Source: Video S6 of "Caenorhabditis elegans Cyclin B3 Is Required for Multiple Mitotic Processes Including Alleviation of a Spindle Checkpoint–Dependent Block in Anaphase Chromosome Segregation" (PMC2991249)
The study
The authors deplete CYB-3 by feeding worms bacteria that express cyb-3 double-stranded RNA, then film early embryos to test what this cyclin does in cell division.

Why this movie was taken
It shows the first mitosis of a one-cell embryo from a cyb-3(RNAi)-treated OD57 hermaphrodite, for comparison with a matching control(RNAi) embryo (Video S5). OD57 expresses mCherry::histone H2B (red, chromosomes) and GFP::α-tubulin (green, microtubules, including the spindle). There is a single panel, labelled "Composite", with both colours overlaid. Embryos were cut from the mother about 24 h after the start of RNAi, mounted on agarose and imaged by spinning disk confocal, with 1 µm Z-sections. The printed clock runs from 0 to about 1531 s over 52 frames, about 30 s apart; playback is 2.5 frames/s. The label "Z = 26.00" is not explained. No scale bar is visible. Anterior is probably to the left, as in the paper's figures, but this is not stated for the movie.

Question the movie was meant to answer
How do the chromosomes, the spindle and the cell behave during the first division when CYB-3 is depleted, and with what timing?

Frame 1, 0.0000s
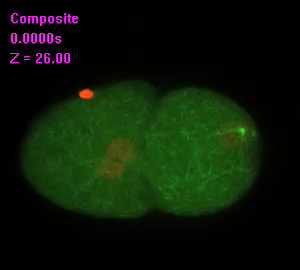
The C. elegans zygote carries two haploid genomes in separate pronuclei, one from the oocyte and one from the sperm. The sperm also brings the centrioles, which build the centrosomes. Normally microtubules from these draw the pronuclei together; the complex then centres and rotates, cyclin B–CDK-1 drives nuclear envelope breakdown, and the spindle aligns, segregates the chromosomes and cues an asymmetric cleavage. CDK-1 works with several B-type cyclins, so depleting CYB-3 asks which of these steps, and what timing, need this one.

The embryo is in interphase or early prophase, before the pronuclei meet. H2B is faint and diffuse in the pronuclei, as expected of decondensed chromatin. The sperm pronucleus sits against the presumed posterior cortex beside a bright tubulin focus with radiating microtubules, its centrosome; a fainter spot nearby may be the second. The deep mid-cell indentation is probably the transient pseudocleavage furrow of a polarizing zygote, not cytokinesis. Just anterior to it, the maternal chromatin forms two adjoining masses, either a lobed pronucleus or two, which would hint at an earlier meiotic error. The compact, bright H2B body at the anterior surface is a polar body, showing that at least one meiotic extrusion occurred.

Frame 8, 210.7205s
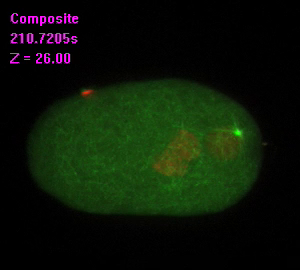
The maternal chromatin is migrating toward the sperm pronucleus, moving from the anterior half into the posterior half until only a narrow gap remains. In wild-type zygotes, dynein drives most of this movement along sperm-aster microtubules, so this transport is probably still working here. Most of the movement came between about 60 and 150 s, then slowed. The usual fast final approach is not evident, though one embryo cannot tie that to CYB-3 loss.

The furrow relaxed completely by about 180 s without dividing the cell, confirming pseudocleavage. The two maternal lobes travelled together and now form one angular mass, so they are either one lobed pronucleus or two pressed together.

The sperm pronucleus has swollen and its centrosome remains the brightest tubulin focus, on the side facing the posterior cortex; a second centrosome is not clear here. H2B remains diffuse to finely grainy, without distinct condensed chromosomes, so the embryo still appears to be in early prophase.

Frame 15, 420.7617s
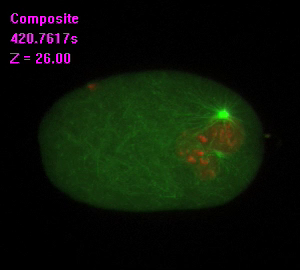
The zygote has brought its pronuclei together and moved deeper into prophase, so CYB-3 depletion has not blocked pronuclear meeting, visible by about 240 to 270 s, or the start of condensation. Maternal H2B broke into distinct clumps by about 300 s and is now compact bodies, while sperm chromatin is still mostly thread-like. The two genomes therefore look out of step, although chromosome orientation or residual meiotic defects could contribute. The maternal chromatin now occupies at least two rounded compartments, favouring more than one maternal pronucleus, probably from faulty meiotic segregation.

The main centrosome has grown much brighter with a larger aster, consistent with mitotic maturation. After about 360 s it shifted along the sperm pronucleus to its lateral side. A weaker tubulin streak in the opposite groove may mark the second centrosome, partly out of focus, or only a microtubule bundle. The complex remains posterior, with no convincing centration yet. The nuclear outlines persist and no spindle has formed, so nuclear envelope breakdown has probably not occurred.

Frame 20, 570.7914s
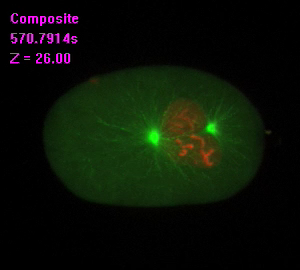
The zygote is centring and rotating its nucleus–centrosome complex, so CYB-3 depletion has not stopped this dynein-dependent positioning. The centrosome axis turned steadily, by roughly 20° per frame, from nearly transverse at 450 s to within about 10° of the long axis, while the pronuclei moved anteriorly. The complex still lies posterior of centre.

The streak in the groove was indeed the second centrosome: it was a distinct aster by 450 s and nearly as bright as the first by 480 s, so duplication and separation worked. Both asters are strong while the cytoplasmic microtubule network has thinned, as expected when maturing centrosomes take over nucleation, although the cytoplasmic tubulin signal also bleaches steadily.

Maternal chromosomes are now bright rods and curved threads, some long or touching, whereas sperm chromatin remains faint and thread-like, so the mismatch persists. At about 480 s the maternal side seemed to hold more than the six bodies expected of a haploid set, which could mean a meiotic error, though overlap and beading along single chromosomes make counting unreliable. Nucleoplasmic H2B is still retained and no spindle has formed, so full envelope breakdown is unlikely.

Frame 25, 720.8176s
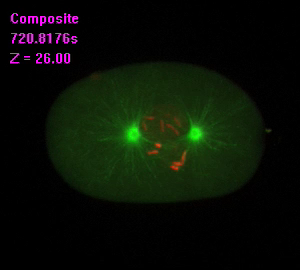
The zygote is probably entering prometaphase as its nuclear envelopes become permeable, so reduced CYB-3 has not prevented this step, at least not completely. Soluble H2B began to leave the maternal pronucleus between about 660 and 690 s, slightly ahead of the sperm pronucleus; between 690 and 720 s it fell sharply in both, to under half of its earlier level. The sperm compartment keeps a round boundary outlined by microtubules, so its envelope is probably leaky rather than dismantled. Residual CYB-3 or other B-type cyclins with CDK-1 could drive this.

Maternal chromosomes had shortened into compact rods by about 630 s. Sperm chromosomes showed rod-like segments from about 660 s and resolved into roughly six dimmer, thinner rods by 720 s, close to a haploid set, so their condensation was delayed rather than blocked. Before losing its soluble H2B, the maternal nucleoplasm had come to share a single contour by about 600–630 s, so one lobed pronucleus is now as likely as two.

The complex has nearly centred, and the centrosome axis, after overshooting by about 15°, now matches the long axis. Both asters remain large, but the maternal chromosomes lie off-axis in two groups; microtubules may be engaging some, but no bipolar spindle or metaphase plate exists yet.

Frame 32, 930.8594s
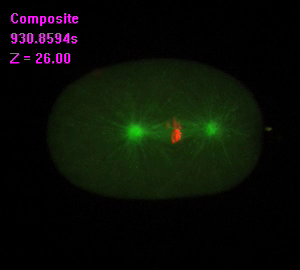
The zygote has built a bipolar spindle and drawn both genomes toward a metaphase plate, so CYB-3 depletion has not blocked spindle assembly or most chromosome congression. Soluble H2B was lost from the sperm compartment by about 750 s. By 780 s microtubules had entered the chromosome region, and by 870 s even sperm chromosomes that had lain near the anterior pole at 840 s were largely gathered midway. This implies working kinetochore attachments, though a faint chromosome at the plate's anterior edge now suggests incomplete alignment.

Maternal and sperm chromosomes still sit side by side as brighter and dimmer halves of the plate, as expected when two pronuclei share their first spindle. The spindle has lengthened by about one-fifth, mainly by posterior-pole movement, consistent with posterior-biased cortical pulling.

No sister sets have separated about 210 s after envelope permeabilization. Other work puts wild-type anaphase onset about 130 s after nuclear envelope breakdown, with a range of 110–190 s (PMC3411242), and the matched control embryo parts its sisters within 150–180 s of losing soluble H2B. This embryo is therefore already late, perhaps through checkpoint signalling, although congression itself took much of the time.

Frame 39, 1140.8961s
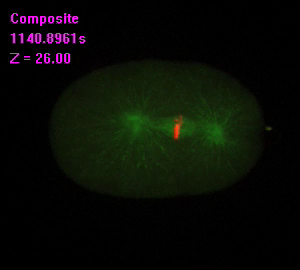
The zygote is now holding at metaphase with its sister chromatids unseparated. About 420 s after envelope permeabilization, more than twice the interval in the matched control embryo and about three times that reported for wild type (PMC3411242), H2B still marks one plate. The brighter maternal chromosomes tightened into a thin bar by about 1020 s, while the dimmer sperm chromosomes remain ragged, with a piece slightly toward the anterior.

Other parts of the cell seem to be moving on. The centrosomes have become dimmer and broader; bleaching is small over this interval, but changes of focus contribute, since much of the dimming came abruptly at 960 s. The anterior centrosome looks irregular at this moment. From about 1050–1080 s, the microtubules around the plate form a lens distinct from the asters. Between 1110 and 1140 s the spindle axis tilted the other way, though the poles moved only slightly farther apart. In wild type, rocking accompanies anaphase, and it is the posterior centrosome that later flattens while the anterior one stays round (PMC13643532), so cortical pulling may be acting on a spindle whose chromosomes cannot part. Checkpoint arrest or a failure to release sister cohesion could explain this. No clear furrow has formed.

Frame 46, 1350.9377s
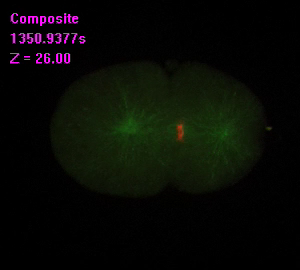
The zygote has begun cytokinesis without separating its sister chromatids, so the cortical and chromosome cycles have come apart. A slight indentation at about 1200 s, roughly 480 s after envelope permeabilization and twice the interval in the matched control embryo, is now a furrow advancing from both sides, while H2B still forms one plate. In other embryos, furrowing needs CDK-1 activity to fall, so the cell is probably leaving mitosis. This weakens a sustained checkpoint arrest as the sole explanation, but fits a late exit after a checkpoint delay, with the sisters still joined or not pulled apart.

The spindle is rocking: its axis tilted one way at 1140 s, the opposite way at 1200 s, back by 1230 s, level at 1260 s and tilted again at 1290 s. Its poles are now nearly one-fifth farther apart, so the cortical force generators are active, yet the plate has not split. The lens of microtubules around the plate was still clear at 1290 s. At 1320 s it and the H2B plate dimmed together and abruptly, and the plate then partly recovered, which points to a change of focus rather than spindle disassembly or decondensation. The furrow lies posterior of mid-cell and slightly anterior to the plate, which may therefore end up in the posterior daughter.

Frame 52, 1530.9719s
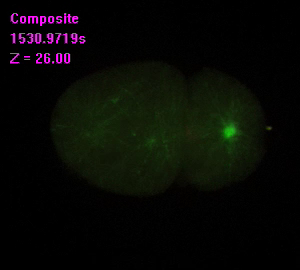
The embryo is leaving mitosis and cleaving without having segregated its chromosomes. The lens of spindle microtubules and a sharp H2B plate were both still present at 1410 s, almost 700 s after envelope permeabilization, and H2B never resolves into two poleward sets. From 1440 s the single mass loosens and fades until barely visible. Loss of focus probably explains much of the fading, because decondensation alone should spread the histone signal rather than remove it, and no round, swelling nucleus like those in the control embryo appears. The lens disappears by about 1470 s, as expected of spindle disassembly, though it faded along with the plate.

The furrow held nearly the same depth from about 1320 to 1470 s, then a boundary appeared across the cell and shifted posteriorly by about 6% of embryo length. The chromatin now lies at this division boundary rather than clearly in the posterior daughter. It risks being cut or trapped, though complete closure is not established.

The anterior centrosome broke into weaker, separating foci by 1470 s, while the posterior one became a compact, bright aster. In the control embryo the posterior centrosome disperses first, so the order is reversed here. In other work, centrosomes dismantle and move apart at mitotic exit even when separase is depleted and sisters stay joined (PMC3722485). Thus the centrosome and cortical cycles seem to continue while chromosome separation fails. CYB-3 probably supports anaphase onset, but this embryo alone cannot distinguish checkpoint silencing from cohesion release.

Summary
The zygote must unite two pronuclei, align their chromosomes on one spindle, separate the sisters and cleave between them. This CYB-3-depleted embryo completed the early steps. Its pseudocleavage furrow relaxed by 180 s and its pronuclei met by about 240–270 s. Maternal chromosomes formed clumps by 300 s, whereas sperm chromosomes became clear rods only by about 660–720 s. Two centrosomes were evident by 450 s, and they then rotated and centred with the pronuclei. The nuclear envelopes became permeable at about 660–750 s, microtubules entered the chromosome region by 780 s, and a mostly aligned plate had formed by 930 s. The sisters then stayed together while the spindle rocked, its poles drifted apart and the centrosomes broadened. Furrowing began at about 1200 s with the plate intact, and plate and spindle microtubules were still sharp at 1410 s. From about 1440 s the single H2B mass loosened and faded, at least partly out of focus, and by 1531 s a division boundary passed through the region of the faint chromatin. The embryo therefore appears to have left mitosis without segregating its chromosomes.

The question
The movie largely answers the question. With CYB-3 depleted, a bipolar spindle forms and most chromosomes congress, but no anaphase separation is visible. The frames at 930, 1141, 1351 and 1411 s show one H2B plate, and the later frames show it fading without two poleward sets. In the matched control (Video S5), sisters part 150–180 s after soluble H2B is lost and furrowing starts at about 240 s. Here furrowing starts at about 480 s, with the sisters still together, so cytokinesis is about twofold late but not blocked. A second CYB-3-depleted embryo (Video S8) also furrows around one unsplit plate, so the defect is not peculiar to this embryo. When the checkpoint protein MDF-1 is depleted as well (Video S10), two chromosome sets separate. Other authors describe the block as failed dynein-dependent removal of checkpoint proteins from kinetochores (PMC3411242). This movie alone cannot separate that from failed cohesion release, and single embryos do not show how consistent each outcome is.

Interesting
Maternal chromosomes condensed earlier and kept brighter H2B than sperm chromosomes. The control shows a milder version: its maternal chromatin also condenses first, but both sets are distinct by about 210–240 s, well before H2B loss, and similarly bright. CYB-3 depletion may therefore exaggerate a normal lag, perhaps by slowing replication or condensation of sperm chromatin. I am confident in the mismatch, less so in its cause. Labelled condensin and replication markers in several embryos would test it.

Maternal chromatin seemed to occupy at least two compartments at 421 s, possibly with more than six chromosomes, but it shared one contour by about 630 s. Depletion may have disturbed meiosis, or one pronucleus may simply have been lobed. I am only weakly confident in either the extra pronucleus or the count. Filming meiosis and counting chromosomes in full Z-stacks would test it.

At 1531 s the anterior half contained weak, separated tubulin foci, whereas the posterior centrosome was one compact, bright aster. This reverses the control, where the posterior centrosome disperses first, and the CYB-3-depleted embryo of Video S8 likewise breaks its anterior centrosome first. The late exit may change where cortical forces act, or the anterior half may be further into the next centrosome cycle. The asymmetry is clear in this plane, though focus could exaggerate it. Centriole and pericentriolar markers, with and without GPR-1/2 depletion, could distinguish these.

